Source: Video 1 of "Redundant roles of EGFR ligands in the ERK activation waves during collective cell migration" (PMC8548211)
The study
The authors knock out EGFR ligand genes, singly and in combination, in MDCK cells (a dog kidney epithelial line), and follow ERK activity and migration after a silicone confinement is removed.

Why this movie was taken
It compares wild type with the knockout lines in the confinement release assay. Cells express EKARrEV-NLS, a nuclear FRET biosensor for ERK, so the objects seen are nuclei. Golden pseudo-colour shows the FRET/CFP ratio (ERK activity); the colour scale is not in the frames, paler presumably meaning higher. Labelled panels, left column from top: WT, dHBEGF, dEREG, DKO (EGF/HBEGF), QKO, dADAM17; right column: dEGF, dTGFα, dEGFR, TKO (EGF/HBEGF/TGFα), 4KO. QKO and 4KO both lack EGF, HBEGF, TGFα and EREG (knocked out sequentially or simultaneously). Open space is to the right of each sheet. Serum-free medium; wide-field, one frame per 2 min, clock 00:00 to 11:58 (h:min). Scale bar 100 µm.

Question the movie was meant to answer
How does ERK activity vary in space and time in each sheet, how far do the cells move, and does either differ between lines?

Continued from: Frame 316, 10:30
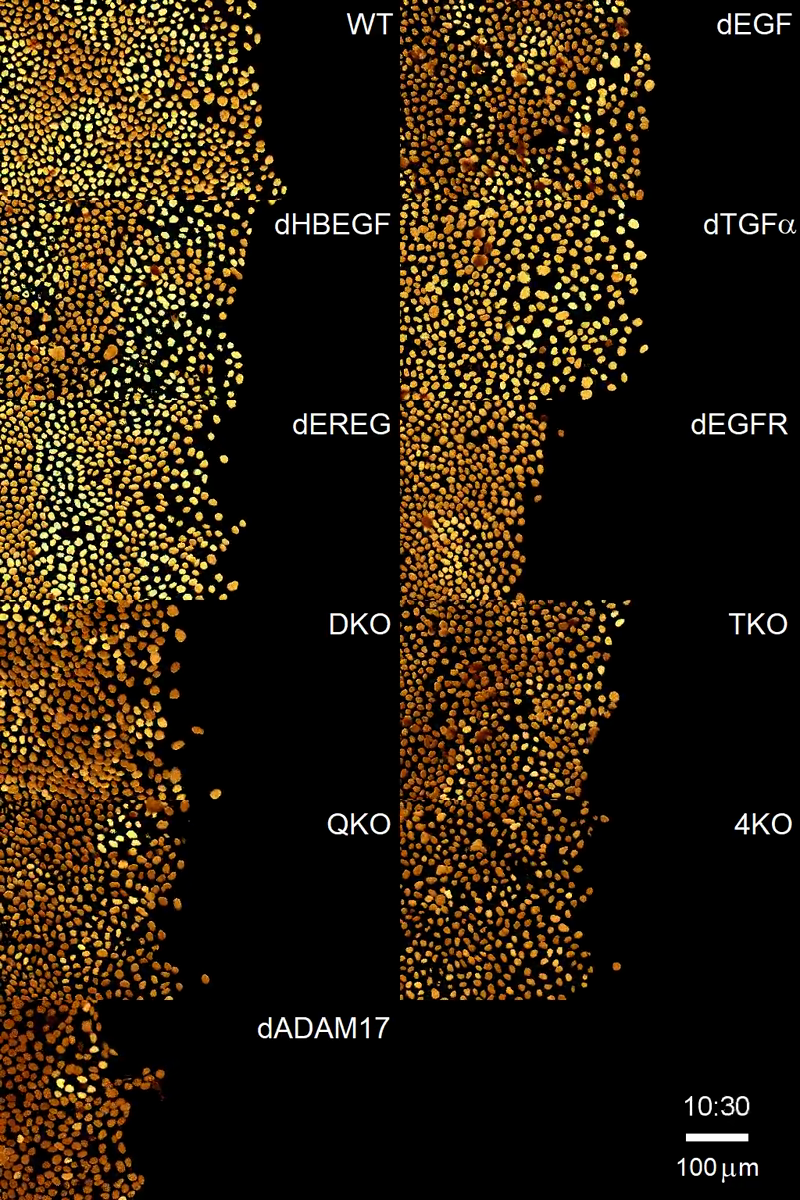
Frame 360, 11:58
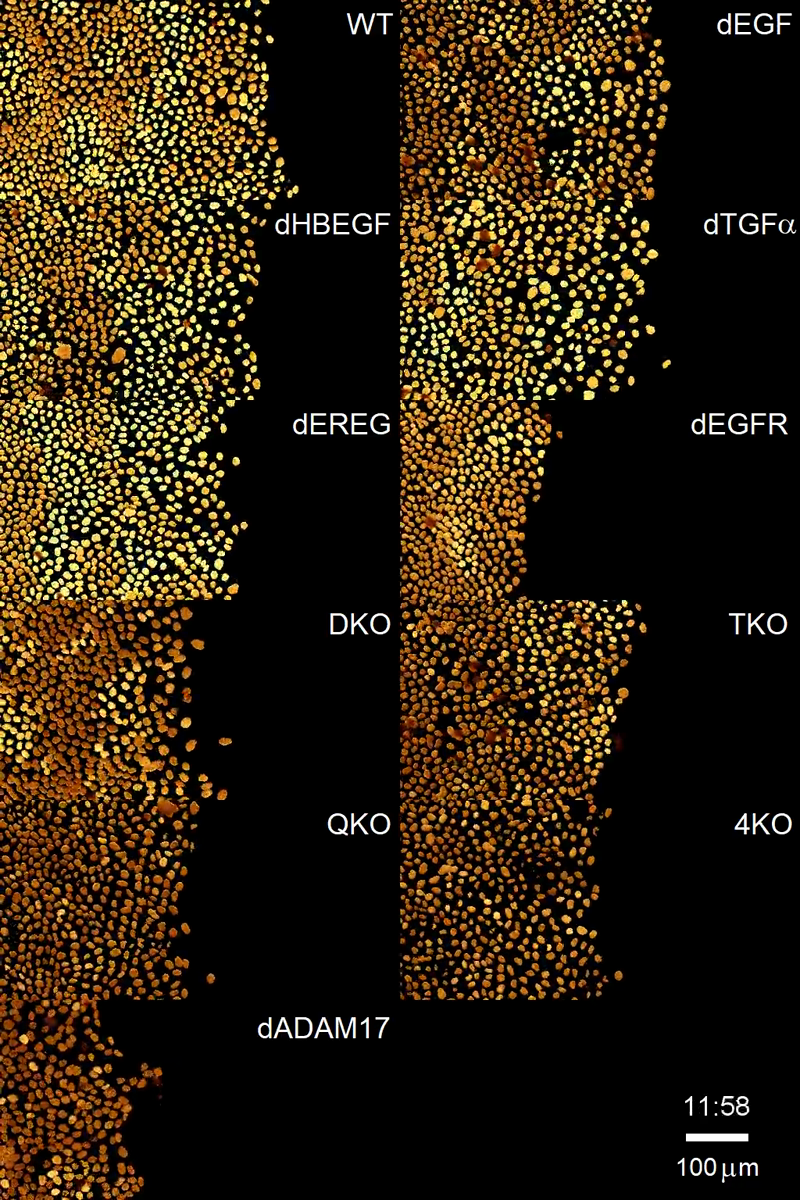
The ERK relay is still cycling at the end of the movie, although most sheets are now moving slowly. WT sends another strong band inward from near its margin from about 10:45. dEREG cells refire behind the margin by 11:00, roughly 90 minutes after the last round, and the active zone extends inward by 11:28–11:58. dEGF edge cells fire again by 11:28 and activity reaches the mid-sheet by 11:58, so a low baseline does not prevent relay. TKO cells fire near the margin around 10:44, fade, then refire by 11:58.

In DKO, a mid-sheet band active around 11:00 moves rearward by 11:28, and another near the margin moves slightly inward by 11:58. dEGFR also relays again: a group near its margin at about 11:06 is followed by cells deeper in the sheet by 11:30–11:58. The QKO group shifts inward as it fades, 4KO drifts inward only weakly, and dADAM17 groups flare and die out in place.

DKO gains about 35 µm, TKO, QKO, dHBEGF and dEGF 20–25, WT, 4KO, dTGFα and dEREG 10–20, and dEGFR and dADAM17 almost nothing. Overall, the ligands look redundant for relay; losing several weakens it and shortens migration without abolishing ERK activity, and even dEGFR keeps a faint, slow rhythm.

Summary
Removing the confinement exposes a free edge, and MDCK cells respond with a relay. Cells move or spread, ligand binds EGFR, ERK turns on, and neighbours probably follow through contraction and ligand shedding (known from earlier work, PMC9573968; only ERK and movement are seen here). Time-zero ERK was partly transient: most sheets that started high darkened by about 00:20, then reactivated, in dHBEGF clearly from the margin inward. To 06:00, WT and the single-ligand knockouts advanced fastest, about 225–255 µm, then all sheets slowed. Strong ERK bands travelled inward in TKO from 04:30 and, mainly after 06:00, in WT, every single-ligand knockout and DKO, at about 2–3 µm/min, returning about every 90–100 minutes in most of these lines. Refractory feedback probably sets the interval. QKO and 4KO showed only weak or short inward relays. dEGFR showed fainter, slower ones, repeating after about two hours. dADAM17 relayed locally before 06:00, then only flared in place. Losing several ligands did not slow every line at once: TKO nearly matched WT to 03:00.

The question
Partly answered. By 11:58, WT had advanced about 365 µm; dHBEGF about 340, dEGF 330, dTGFα 305, dEREG 295, TKO 290, DKO, QKO and 4KO about 235, dEGFR about 160 and the main dADAM17 sheet about 140 (compare 00:00 and 11:58). Single-ligand loss therefore costs under a fifth of the distance, loss of all four about a third, and loss of EGFR or ADAM17 over half. Inward ERK waves persist without any one ligand, in DKO and in TKO; they are weak in QKO and 4KO and faint but visible in dEGFR. dEGF is mostly ERK-low at 03:00 and 06:00 yet keeps pace. One field per line, unequal starting densities and no visible colour scale prevent firm ranking.

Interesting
1. dEGFR still passed ERK activity inward, near 08:02–08:40, 09:06–10:00 and 11:06–11:58, although it barely moved by then. Residual receptor in some cells, another ErbB receptor, or stretch acting without EGFR could carry it. Fairly sure of the relays, unsure of the cause. Test by checking EGFR protein cell by cell, adding EGFR, pan-ErbB and MEK inhibitors, and blocking ROCK.

2. dADAM17 moved about 75 µm in the first 90 minutes but only about 15 µm in the next 90, and nearly stalled after 06:00, while QKO and 4KO kept advancing. Its whole visible sheet shifted together at first, so the early lead may be bulk sliding or a field shift. ADAM17 may act through substrates beyond these four ligands; low density or poor cell health could also contribute. The stall is fairly certain, its cause is not. Test by matching density, rescuing ADAM17 and adding soluble ligand.

3. TKO, lacking TGFα as well as EGF and HBEGF, outran DKO, though both relay ERK. EREG may be upregulated or more effective without TGFα, or the clones differ. In a companion movie, 4KO cells given back EREG also carry strong inward waves, which supports EREG as sufficient. Moderate confidence in the difference, low in the cause. Test independent clones, measure EREG and re-express TGFα.

